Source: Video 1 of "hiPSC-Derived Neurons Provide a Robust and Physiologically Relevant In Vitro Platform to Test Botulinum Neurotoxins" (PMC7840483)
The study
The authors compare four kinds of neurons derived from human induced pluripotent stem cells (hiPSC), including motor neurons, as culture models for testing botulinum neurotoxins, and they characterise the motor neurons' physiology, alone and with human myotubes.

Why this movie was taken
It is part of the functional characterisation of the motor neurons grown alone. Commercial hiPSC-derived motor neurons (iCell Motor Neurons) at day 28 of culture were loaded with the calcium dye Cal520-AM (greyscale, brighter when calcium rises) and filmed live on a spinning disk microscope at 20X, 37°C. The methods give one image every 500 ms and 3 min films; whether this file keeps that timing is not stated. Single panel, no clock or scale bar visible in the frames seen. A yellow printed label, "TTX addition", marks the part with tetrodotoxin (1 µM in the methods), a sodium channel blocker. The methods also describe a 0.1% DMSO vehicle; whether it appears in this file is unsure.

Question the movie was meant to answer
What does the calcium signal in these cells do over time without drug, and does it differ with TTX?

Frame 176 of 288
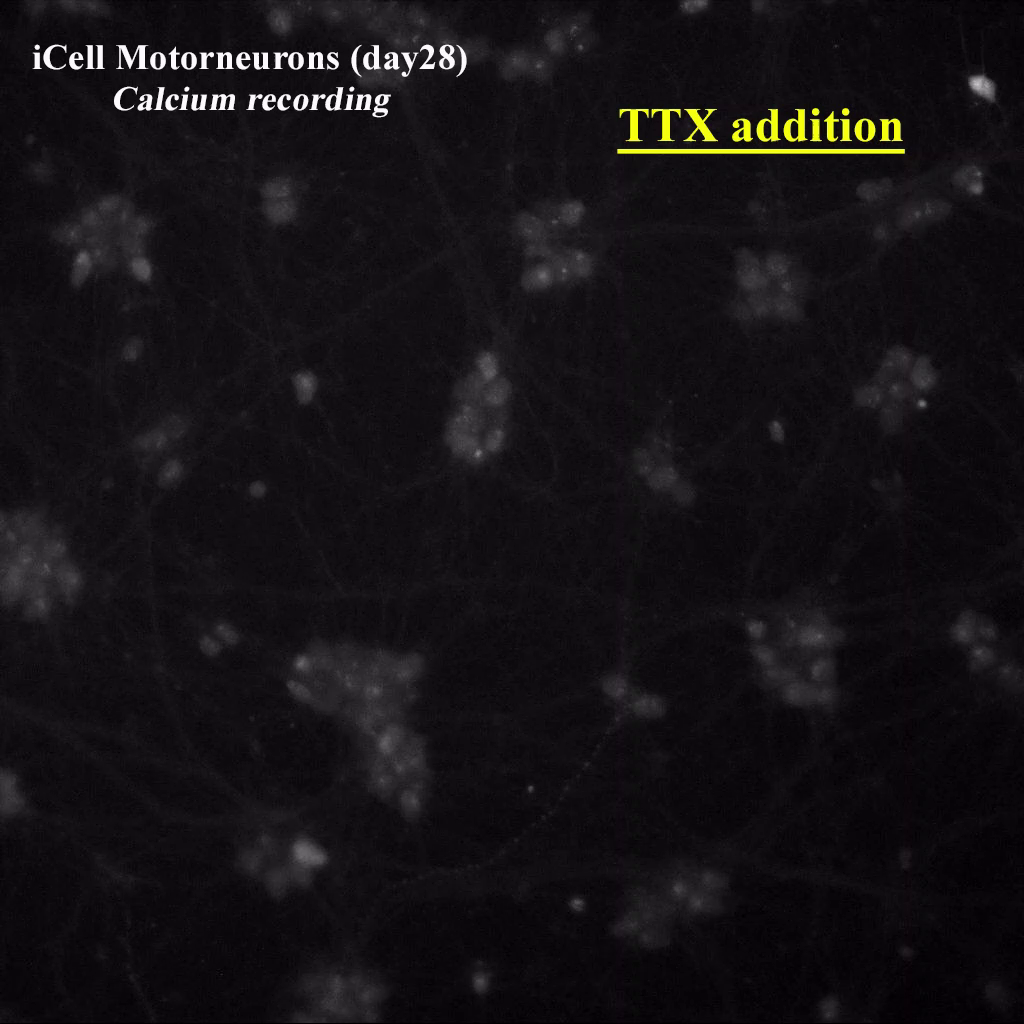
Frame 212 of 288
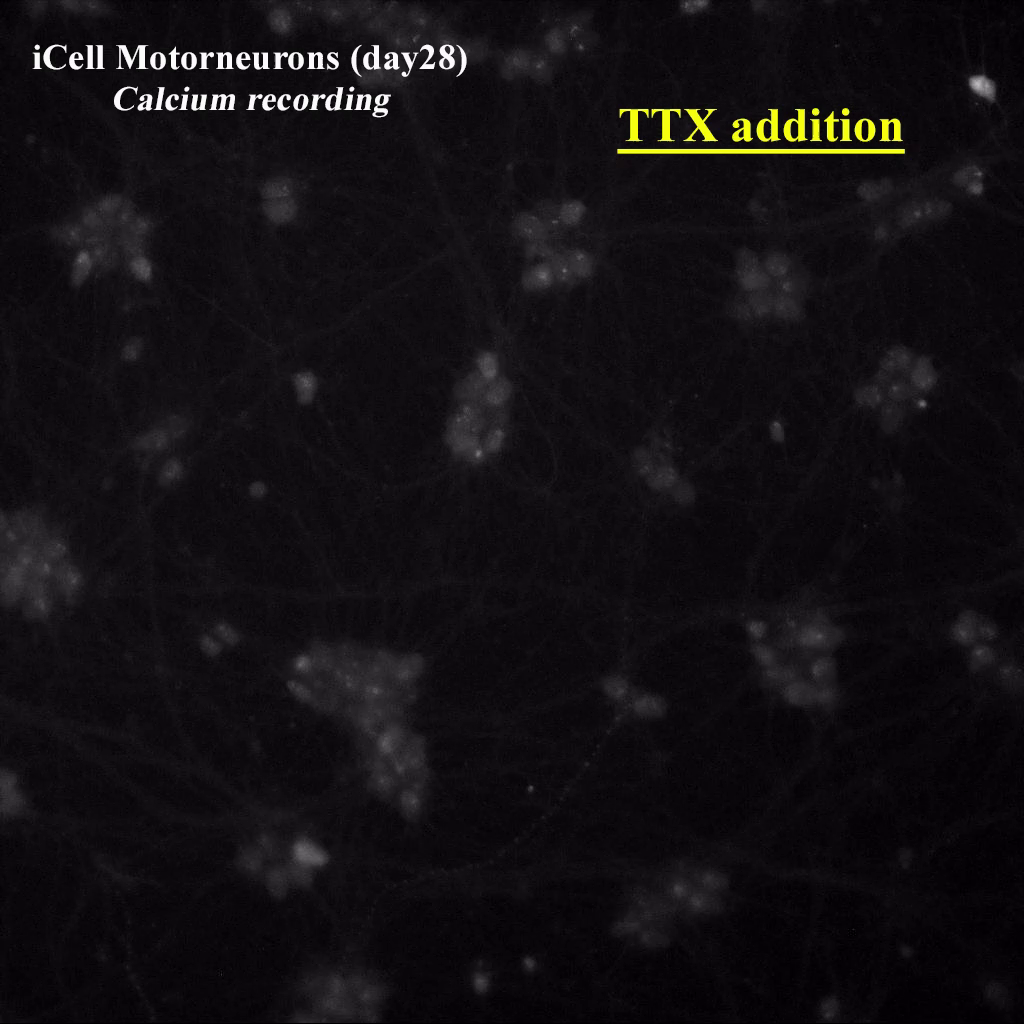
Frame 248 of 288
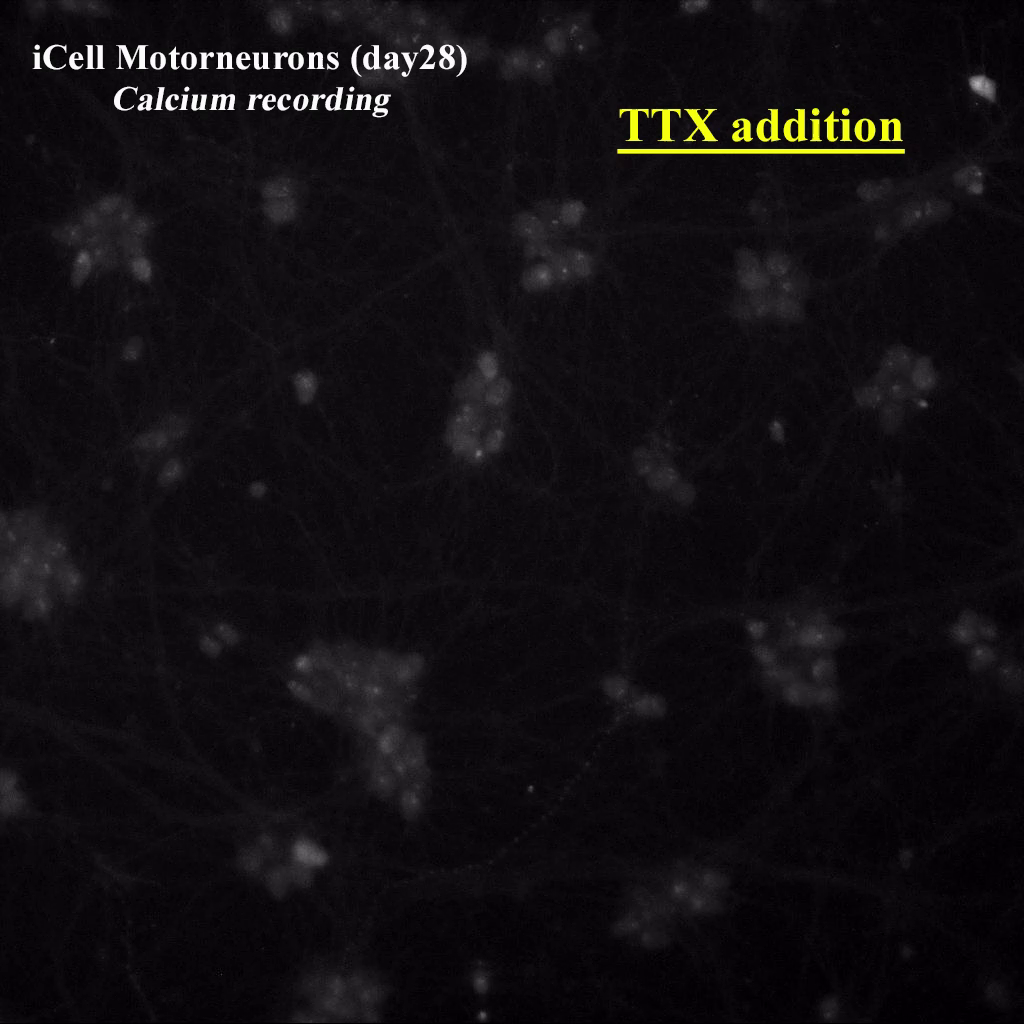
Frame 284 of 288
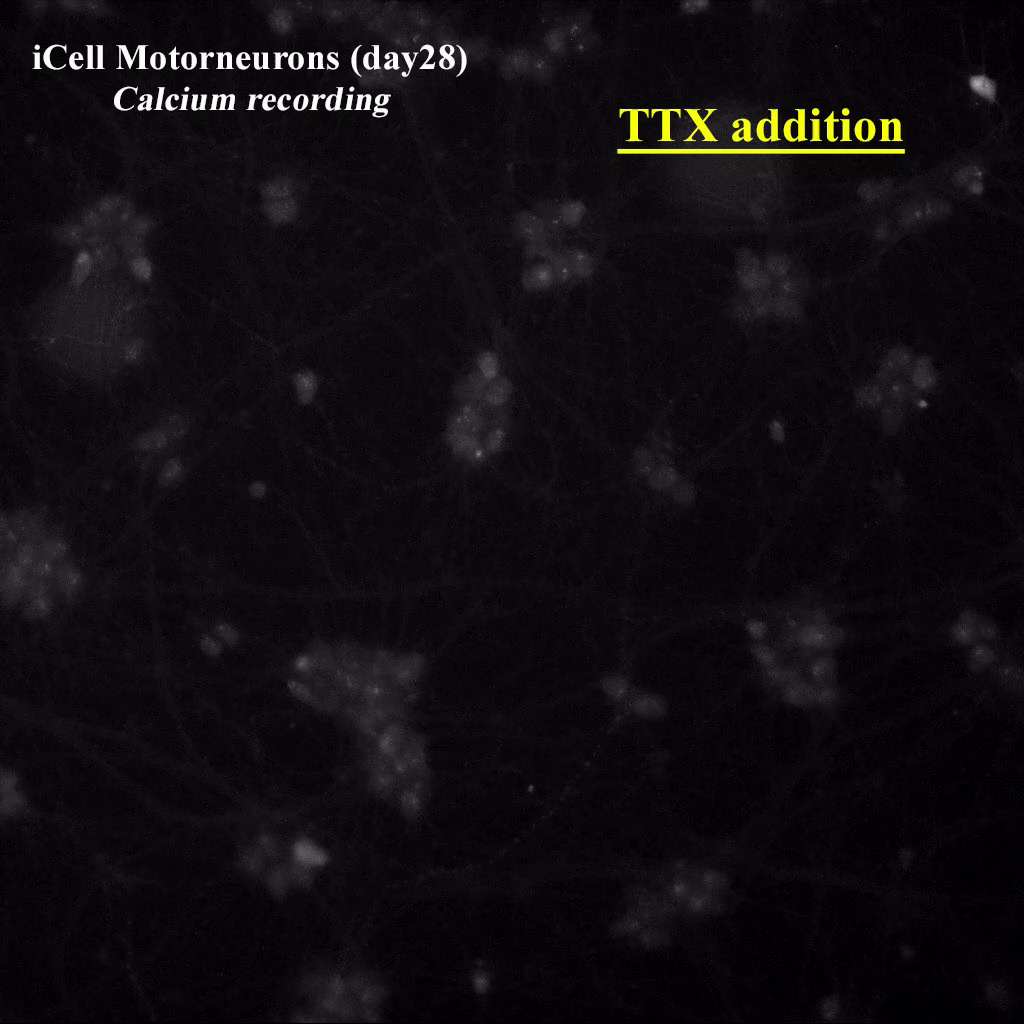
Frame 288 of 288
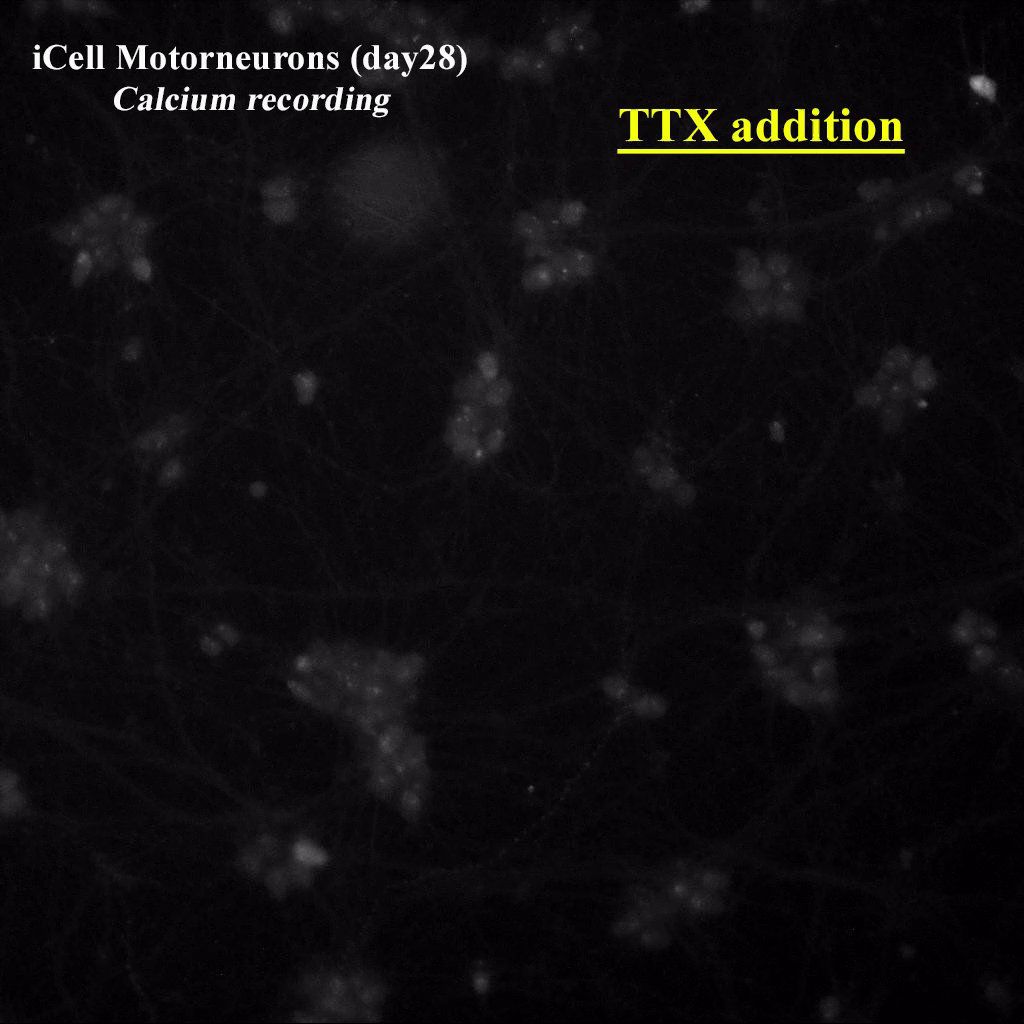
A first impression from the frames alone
Two small neurons keep calcium transients under tetrodotoxin, without recruiting neighbours. Seen: after the label, bursts and almost all single-cell flashes are gone, but these two cell bodies brighten and recover in place. The second is visible at frame 230 and absent at 222 and 238. The notes record that both joined earlier bursts, so they are live members of the network. Known: tetrodotoxin spares voltage-gated calcium channels, internal stores and resistant sodium channels. Inference: these cells may make calcium spikes, release calcium from stores, or carry tetrodotoxin-resistant sodium channels. They could be a distinct subtype in a nominally uniform motor neuron product, which matters for a toxin assay that assumes spike-driven release.

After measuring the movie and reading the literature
Two small calcium flickers survive a nerve blocker
After a drug that blocks nerve impulses silenced a dish of human motor neurons, two small fixed spots in one field still flashed with calcium while their surroundings stayed quiet, but the movie cannot show what cell, cell part or mechanism they belong to.

No test of mechanism can be run here: there is no vehicle field, channel blocker, store depletion, marker or second drug field. What follows concerns 2 sites, 3 clear events, in one field.

Before the drug label, these human motor neurons fire together at frames 38, 102 and 169, with many separate flashes between. After the label at 176 no burst comes in 113 frames, though the earlier spacing was 64 and 67. Stationary flashes fall from 104 events at 52 sites to 5 events at 4 sites; counting only larger ones, from 20 sites to 2. Inverting the images, as a noise check, gives 1 event in the labelled part. The drug therefore removes nearly all activity, and 49 of the 52 earlier sites go silent. The field is dimmer after the label, so the fall is somewhat overstated.

The two larger survivors are those of the first reader. B, at (145,463), flashes at 186-187 and 226 by 44% and 84%, with its ring at 1-5%. C, at (893,501), nearly triples for four frames, 228-231, then fades over about five. C moves about 1 pixel and nothing enters or leaves, while drifting specks move tens of pixels. Seven flashes at B share one place within about 2 pixels and one shape. Passing particles are unlikely for both.

Three things count against 'two small neurons'. The half-height areas, 60 and 120 pixels, are below four reference somata at 152-367, although looser outlines of 192-248 overlap them. Joining bursts proves little, because the surroundings rise 160-231% as well. And B already flickered before the drug, so it is not a response to it; whether that earlier flicker used spikes is unknown. C fired once.

I favour local calcium transients not driven by sodium spikes, in a small compartment or small cell, at about 60%. This is inference. A resistant neuron, glia, or incomplete block remain at roughly 10-12% each.

The paper states that TTX completely abolished the signal, on whole-well traces (Figure 6, Supplementary Figure 1). Those cannot resolve such spots; the field mean does not move at 228-231. Figure 7 concerns muscle contraction. The two other movies opened hold no comparable cells.

TTX-resistant transients are known in striatal putative neurons and astrocytes, and local spontaneous transients in mouse motor neuron growth cones. What remains new is a two-site case in this product: modest, and worth tracing in a vehicle field and a second drug field before any claim of subtype.

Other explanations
1) Small whole neurons of a TTX-resistant subtype (first reader), about 12%. For: real in-place events; a faint cell-like patch under C; looser areas of 192-248 px overlap small somata. Against: half-height area is below four reference somata; 2 sites cannot define a subtype; resistant sodium channels cannot be told from calcium entry or release. 2) Glial or other non-neuronal cell or process, about 10%. For: TTX-resistant events are known in astrocytes. Against: 1-4 frame events are short for glia if the interval is 0.5 s (not stated for this file); no marker. 3) Incomplete drug action leaving a local spike, about 12%. For: mixing and delay unknown; the rate falls strongly but not to zero; label frames follow a visible join at 176. Against: no burst in 113 frames; C is 52 frames after the label and alone. 4) Particle, focus or compression artefact, about 6%. For: specks and blobs drift through after the label; 1-px shift and brightness step at 176. Against: C has no approach or exit; B repeats 7 times at one place with the same shape; image position changes less than 0.1 px from 225 to 235.

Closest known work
Nearest: PMC3893197 (passages read): putative neurons and astrocytes in mouse striatal slice keep slow spontaneous calcium transients in 1 uM TTX, from stores. Same: TTX-resistant transients in single cells. Differs: slice, and events last many seconds. PMC5670157 (passages read): embryonic mouse motor neurons have local spontaneous growth-cone transients through N-type channels. Same: local events in motor neurons. Differs: young mouse cells; no TTX test seen in the passages returned. PMC10146780 (passages read): the same transients in SMA motor neurons; no TTX passage returned. PMC3342170 (passages read): human NT2 cultures, evoked responses fall to about 2-3% in TTX; discussion notes astrocyte oscillations when neurons are blocked. PMC11363105 (search opening only, not opened): TTX-resistant and L-type spontaneous activity in enteric neurons. Left as new: only that 2 sites in one field of iCell Motor Neurons do this. Open titles and abstracts only were searched.

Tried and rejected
Candidate cell at (130,345) for 'beneath an upper cluster': strong own transients before the label, none after; its bump near 283 coincides with a passing blob. Bright post-label maxima at (574,906), (551,940), (511,981), (499,997) are one drifting speck. Repeated or frozen frames: none found. First census gave no output. My idea that TTX-independent flicker is common across the field came out against: 49 of 52 pre-label sites had no detected event after the label. B as an object bobbing through focus: made unlikely by 7 events at one place with one shape. Two 40-52 px one-frame events at (934,706) and (731,769) not claimed: near the noise null.

